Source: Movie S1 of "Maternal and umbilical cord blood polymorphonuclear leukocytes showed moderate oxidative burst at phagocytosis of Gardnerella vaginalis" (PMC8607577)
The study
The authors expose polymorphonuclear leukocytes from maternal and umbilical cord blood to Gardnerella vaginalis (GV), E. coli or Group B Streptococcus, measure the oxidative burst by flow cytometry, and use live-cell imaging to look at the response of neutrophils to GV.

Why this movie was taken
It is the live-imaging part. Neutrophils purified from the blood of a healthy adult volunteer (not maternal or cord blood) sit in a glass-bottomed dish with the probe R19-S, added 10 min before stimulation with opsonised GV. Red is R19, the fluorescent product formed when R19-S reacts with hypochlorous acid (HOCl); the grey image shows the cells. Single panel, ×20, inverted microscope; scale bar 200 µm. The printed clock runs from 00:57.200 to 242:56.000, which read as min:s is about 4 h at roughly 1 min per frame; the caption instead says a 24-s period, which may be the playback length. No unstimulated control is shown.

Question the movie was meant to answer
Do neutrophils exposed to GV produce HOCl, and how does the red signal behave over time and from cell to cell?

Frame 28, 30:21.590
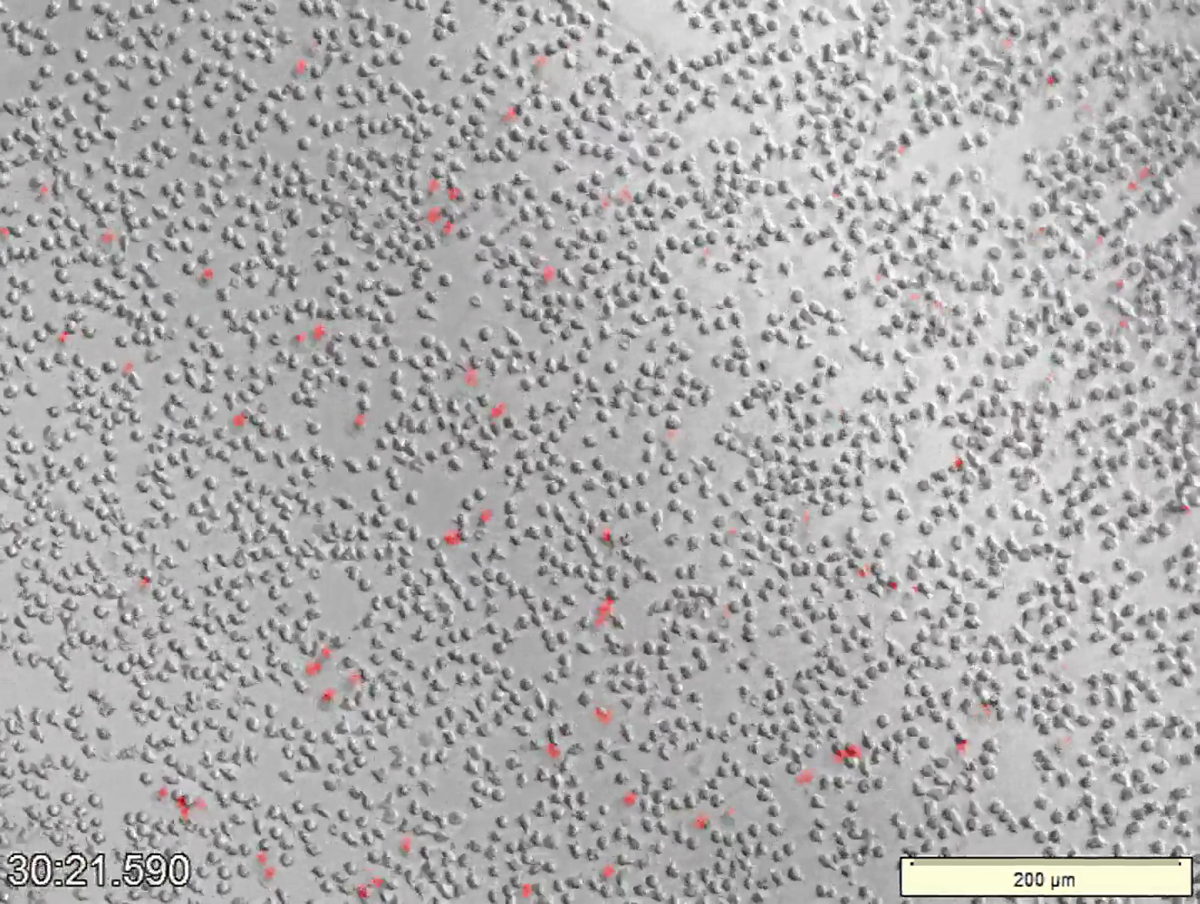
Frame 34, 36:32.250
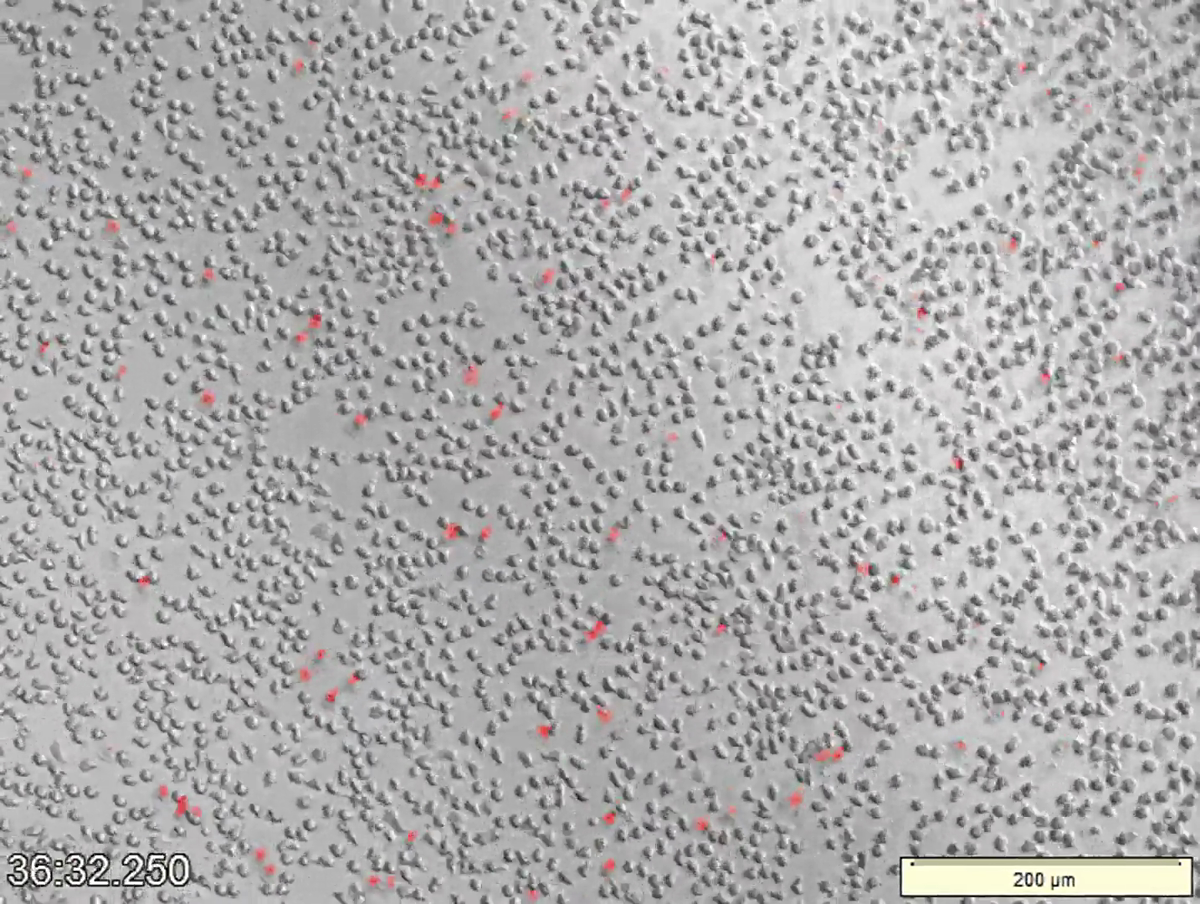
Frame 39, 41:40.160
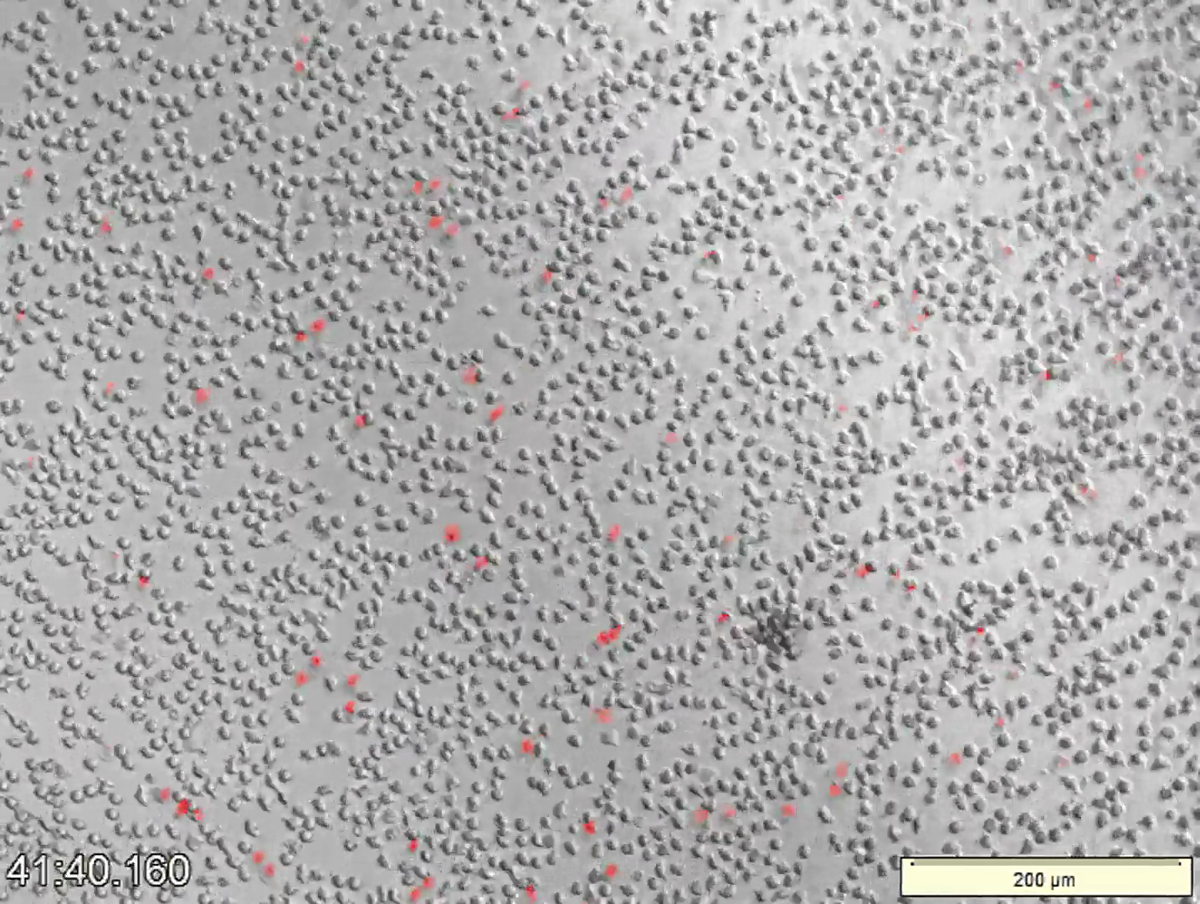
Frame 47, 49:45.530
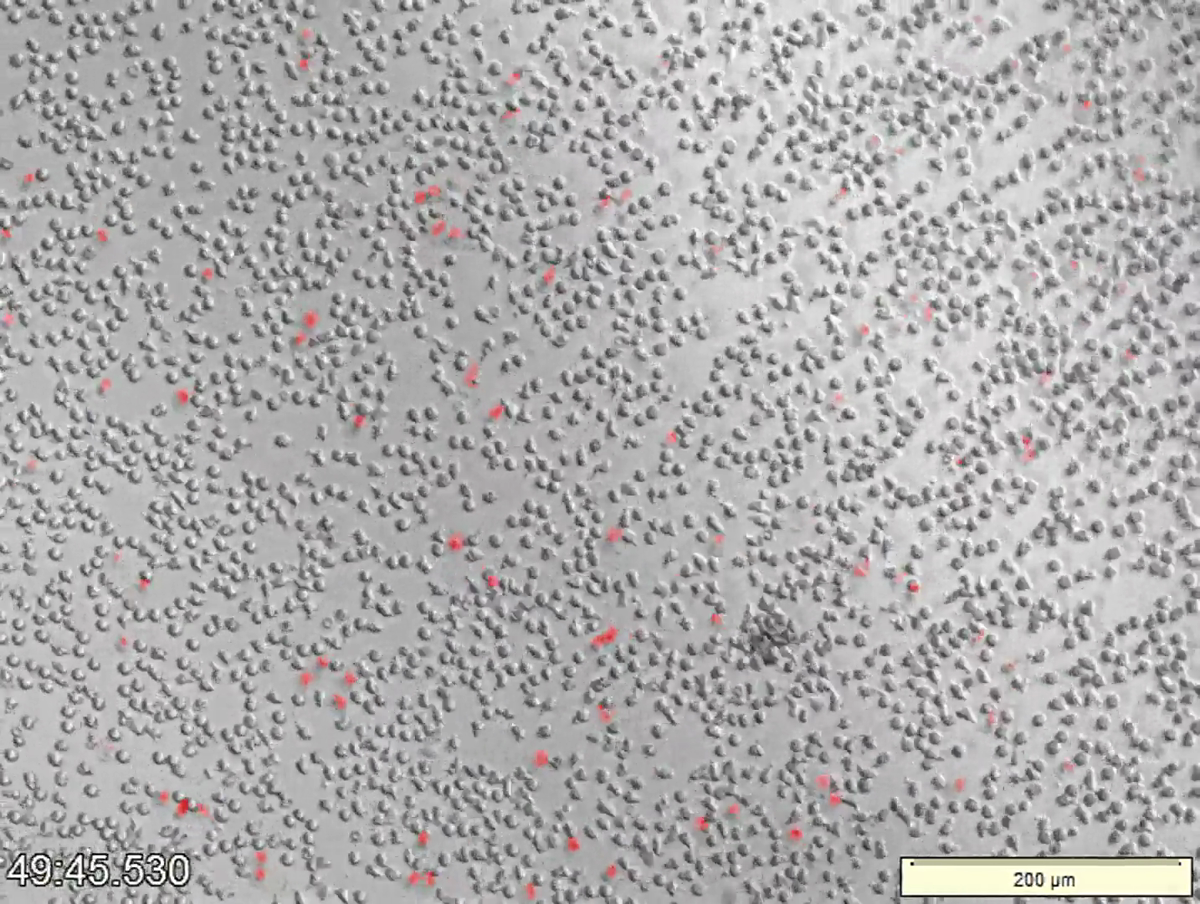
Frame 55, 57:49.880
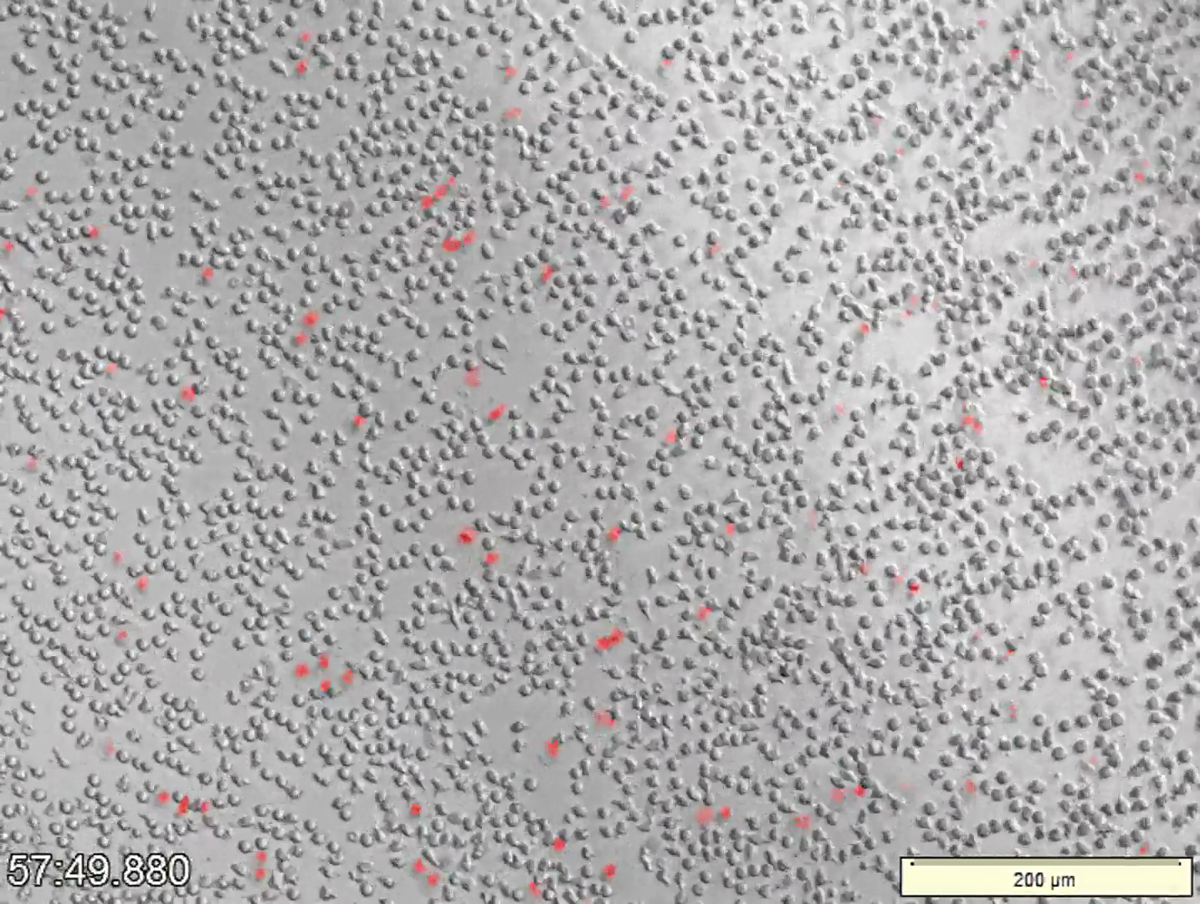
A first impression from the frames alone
One brief swarm forms on a pale R19-negative cell and dissolves without HOCl product. Seen in the frames: a pale swollen cell lies in an open patch from about 31 minutes. Elongated neighbours converge by 37:30, pack into a cluster about 40 µm wide, hold for at least eleven minutes, then loosen and disperse by 57:49. No clear R19 develops in the cluster. Swarming is known to use damage signals and leukotriene B4, but the signal here is a guess. The unusual points are that it happens only once among some 2,300 cells, that it reverses, and that recruitment is uncoupled from detectable HOCl. The fate of the core cell was not followed: it may have been removed, broken up or left behind.

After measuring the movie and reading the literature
One brief neutrophil swarm forms, then disperses
Once in a four-hour recording of one dish, white blood cells piled within about three minutes onto a pale, rounded object, making a knot about 40 micrometres wide that loosened over the next 20 to 30 minutes; the knot shows no red HOCl dye, but with about 3% of cells red that is about what chance would give.

What cannot be tested comes first. There is one swarm, one movie, one donor, no unstimulated control, no death dye, no labelled bacteria and no inhibitor. Cause and mechanism are therefore open, and automated tracking did not show inward movement: cells travel about one cell spacing per frame and links fail in the pile.

The event itself is clear. Neutrophils can call one another to a spot, a behaviour named swarming. Here the site is first a slightly empty patch holding a pale, smooth, nearly immobile object. At frame 33 it is a disc about 11 µm across; at frame 34 stretched neighbours touch it, and at frame 35 files of elongated cells bury it. Dark density then climbs to 7.7 standard deviations above random sites within about three minutes and peaks at 9.4. The pile reaches about 42 µm and leaves the dense state after frame 54, some 20 minutes later, with loose remnants until about frame 64. Meanwhile the surrounding ring loses about 13 detected cells, a fall seen at 0 of 200 random sites, and then recovers. Cells 80-130 pixels out are radially aligned at frames 34-35, but nearer cells only weakly so. The later, larger dense patch is a slow monolayer of round cells.

The claim that recruitment is uncoupled from HOCl does not hold up. The swarm has no red product: at most 7 grey levels above background, while a positive cell 45 pixels away is plain. Yet only 68 of about 2,100 cells are positive at that time, and 32-47% of random groups of 20-30 cells contain none. One negative swarm is uninformative, and the overlay may hide faint signal.

The seed's identity is inferred. A rounded or dying neutrophil fits its size and smoothness and resembles the rounded pioneer of zebrafish swarms (PMC8298094), but a bacterial clump on or in the cell cannot be excluded. A second pale body attracts no swarm, so paleness alone is not the trigger. A pale cell lies 25-30 pixels from the site at frames 82-98; whether it is the old core is unknown.

The source text and both figures do not report clustering of this kind. Transient human swarms are known on intermediate-size yeast clusters, and quickly disintegrating ones under the oxidase inhibitor DPI (PMC7184738). What is left as new is only the setting, and Gardnerella cannot be credited with causing it. This is a well-measured example of a known behaviour.

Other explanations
1) Seed is a clump of opsonised GV or debris, on or in the pale cell. For: bacteria were added; human neutrophils make transient swarms on intermediate-size yeast clusters (PMC7184738). Against: smooth, cell-sized disc at f33. Untestable here, bacteria unlabelled. About 30%.
2) Random crowding. For: dense motile field, tracking without inward bias. Against: z 9.4 versus random sites, 3-min rise, ring deficit reached by 0 of 200 random sites (35-105 px), multilayered pile; later crowding is slow and monolayered. About 4%.
3) Focus, drift or codec artefact. Against: sampled shifts about 1 px or less; surrounding cells stay sharp. About 1%.
4) Recruitment truly uncoupled from HOCl. For: no R19 in the swarm. Against: no R19+ object is expected at 32-47% of random sites with 20-30 cells. One swarm cannot show uncoupling. About 8%.

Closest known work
Nearest: PMC7184738 (opened, passages): human neutrophils in vitro make transient swarms, resolving on their own, on 20-100-cell yeast clusters; with the NADPH oxidase inhibitor DPI swarms form rapidly and quickly disintegrate. Same: human, in vitro, transient. Differs: patterned Candida, no HOCl imaging.
PMC8298094 (opened, passages): zebrafish swarms start on one rounded, non-motile pioneer neutrophil; 14% of larvae show transient clusters (<1 h). Same: single rounded seed, transience. Differs: in vivo wound, no HOCl probe.
PMC10777075 (opened, passages): ROS mainly in central areas of swarms on a chip. Differs: patterned particle targets; if general it argues that ROS should be present in swarms, which R19 here neither shows nor excludes.
PMC7372224 (opened, passages): contact with necrotic tissue triggers calcium and LTB4 alarm signals in zebrafish.
PMC8648768 (search hit only): comment on swarm self-limitation.
Left as new: only the setting, a single event with opsonised GV and an HOCl probe. No report found for Gardnerella and neutrophil swarming in one search.

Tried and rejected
Mutual-nearest-neighbour linking for radial speed: 87% linked, but fast cells move about one cell spacing per frame; it gave outward or null values in the swarm (z -5.1 at f38-42, 15-45 px) and is reported as not supporting inflow. Direct counts inside the pile (7-12 throughout) fail because cells overlap; ring deficit used instead. Second-swarm candidates at (950,460), (845,760), (1040,350): small R19+ groups or loose packing. Late dense patches: monolayers. A cell at the former core site turns R19+ at about f96, over 40 min after the dense phase; cells had come and gone, so a link to the core is neither claimed nor excluded.

